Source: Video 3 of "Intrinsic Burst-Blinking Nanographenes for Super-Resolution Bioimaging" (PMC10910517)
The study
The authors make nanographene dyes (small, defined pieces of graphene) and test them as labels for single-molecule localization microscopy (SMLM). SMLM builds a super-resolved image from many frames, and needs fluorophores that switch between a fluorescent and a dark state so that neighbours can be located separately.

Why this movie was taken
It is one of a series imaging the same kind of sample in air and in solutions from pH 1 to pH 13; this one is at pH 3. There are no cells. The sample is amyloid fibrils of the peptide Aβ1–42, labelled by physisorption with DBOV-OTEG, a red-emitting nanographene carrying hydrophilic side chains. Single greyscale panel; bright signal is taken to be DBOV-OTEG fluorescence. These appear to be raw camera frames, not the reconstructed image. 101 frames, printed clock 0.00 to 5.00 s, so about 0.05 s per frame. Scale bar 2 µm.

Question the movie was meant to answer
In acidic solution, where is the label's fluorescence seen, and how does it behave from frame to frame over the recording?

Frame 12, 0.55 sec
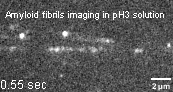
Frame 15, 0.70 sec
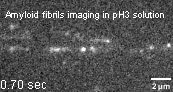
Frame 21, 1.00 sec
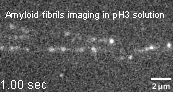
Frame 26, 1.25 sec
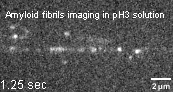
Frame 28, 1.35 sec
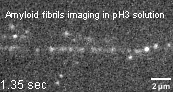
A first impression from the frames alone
A hidden, sparsely labelled third fibril traced only by recurring flashes. Seen: brief spots keep appearing on one gently tilted line. They include a site below the near end of the continuous stretch that recurs at about 0.25, 0.70, 1.25-1.60, 1.85 and 2.00 s, a site firing at 0.90, 1.70 and 5.00 s, and the emitters below the tilted segment. Almost no steady glow joins them, unlike on the main and upper fibrils. Inference: a fibril with far less bound dye, so label density may differ strongly between fibrils in one sample, perhaps through polymorphism, thickness or surface charge at pH 3. Structural polymorphism of Aβ fibrils is established.

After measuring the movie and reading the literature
Aligned dye flashes beside a labelled amyloid fibril
Beside a brightly labelled amyloid fibril in one movie, about ten flashing spots fall along a roughly straight path, but no continuous strand is detected between them, so they may be dye-bearing deposits or a very sparsely labelled strand.

Whether a third fibril lies under these flashes cannot be settled here: there is no AFM, second stain or peptide-free control of this field, and the one backbone test I could run came out against it.

What is seen: the fibrils carry a blinking dye, so a strand with few dyes would show only as flashes. Below the main fibril 14 fixed sites fire, 12 in a band about 9 µm long, at the times the reader gave. They are as bright as spots on the fibrils, as sharp as an isolated spot, and not a shifted copy of anything. Ten of 14 lie within 0.15 µm of one line, matched by 0 of 1500 uniform random sets. The path nears the main fibril from 1.3 to 0.7 µm, and strips further out are empty. Per unit length it gives about one-fifth of the visible fibrils' signal.

What speaks against a fibril: between the spots there is no ridge of light (-2.15 counts, 24 columns), whereas a strand five times dimmer than the upper fibril should give 4 to 6; halo from the main fibril biases this downward. Two sites supply 54 of 98 events, and events decline while the fibrils do not. These two are lit in 22 and 32 of 101 frames, while one dye in saline is on about 0.3% of the time at first, which suggests clusters of dyes. A 0.3 µm step fits better than one line. If sites crowd steeply toward the fibril, alignment is marginal or not significant.

In 0 of 5 other movies is there a similar row, though those have too few off-fibril sites for the same line test. Two of the five, air and pH 9, show fibrils of unequal brightness.

Inferred: separate deposits of dye and peptide lead narrowly (about 50%) over a very sparsely labelled strand (about 40%). The sample was dried and washed, the stock held oligomers, and the dye clusters in saline. Published reconstructions show puncta mostly on one side of the fibril in 3 of 7 pH panels, but Figure 2a also shows a bundle forking into a thinner strand. Polymorphism or charge at pH 3 is untested; dye was present throughout growth.

The passages read do not discuss the row, and the pH 3 panel appears to show another region. Fibrils of unequal dye brightness in one sample are known for prion protein; what is left is one unverified row. AFM, ThT, or the full 20,000-frame recording would decide it: a filament should fill in, deposits should stay dots.

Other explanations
1. A thin, very sparsely labelled fibril or frayed side strand, as the reader proposed (about 40%). For: alignment; tilt relative to the main fibril; Figure 2a and the air movie show a dimmer strand joining a brighter one. Against: no backbone ridge, a 0.3 µm step with a 1.8 µm empty gap, over half the events from two sites. A strand carrying only isolated dyes would show no backbone, so it is not excluded. Polymorphism, thickness or surface charge as its cause is untested; dye was added before the five-day growth, so pH 3 during imaging need not explain labelling.
2. Chance alignment of independent off-fibril dyes (about 8%). For: one case, few sites, line chosen after looking, steep-decay null p up to 0.17. Against: p<0.001 uniform, p=0.001 with x shuffled.
3. Ghost, drift or splice (about 2%). Against: no shifted copy correlates (mean r 0.007, best 0.135), sites stay fixed to 0.1-0.3 px, frame differences are uniform.

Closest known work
Nearest opened: PMC10100569 (passages read). Prion-protein fibrils in one preparation differ in dye brightness, straight multi-strand bright ones and dim ones, by TIRF and transient-binding super-resolution. Same: neighbouring fibrils unequal in dye signal. Differs: other protein, Nile dyes, structure checked by EM. Left as new: only one unverified row of flashes with DBOV-OTEG on Aβ1-42.
PMC11299178 (opened, passages): self-blinking ThT SMLM of alpha-synuclein fibrils separates two close fibrils and counts localizations per length. Differs: dye and protein; no spots-only fibril in the passages read.
PMC10910517 (source, opened): off-fibril puncta and forked bundles plotted without comment in the passages read.
PMC9141448, PMC8836192: abstracts only, not opened; Aβ polymorph-dependent ThT binding, and dye-labelled Aβ42 fibrils.

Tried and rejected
Ghost or reflection: no correlated shifted copy. Out-of-focus fibril: spot widths equal an isolated spot. Continuous dim backbone: not detected, contrast negative in mean, median and 30th-percentile images; an earlier gap profile had shown only a weak shoulder. Coordinated firing: pairwise correlations near zero except 0.40 for one pair. Discarded: negative-peak count, because dark filter rims around bright fibrils contaminate it; pH 9 'faint top' flux, contaminated by caption text. My first draft favoured a sparse strand; the gap-ridge test and the duty-cycle comparison lowered it.

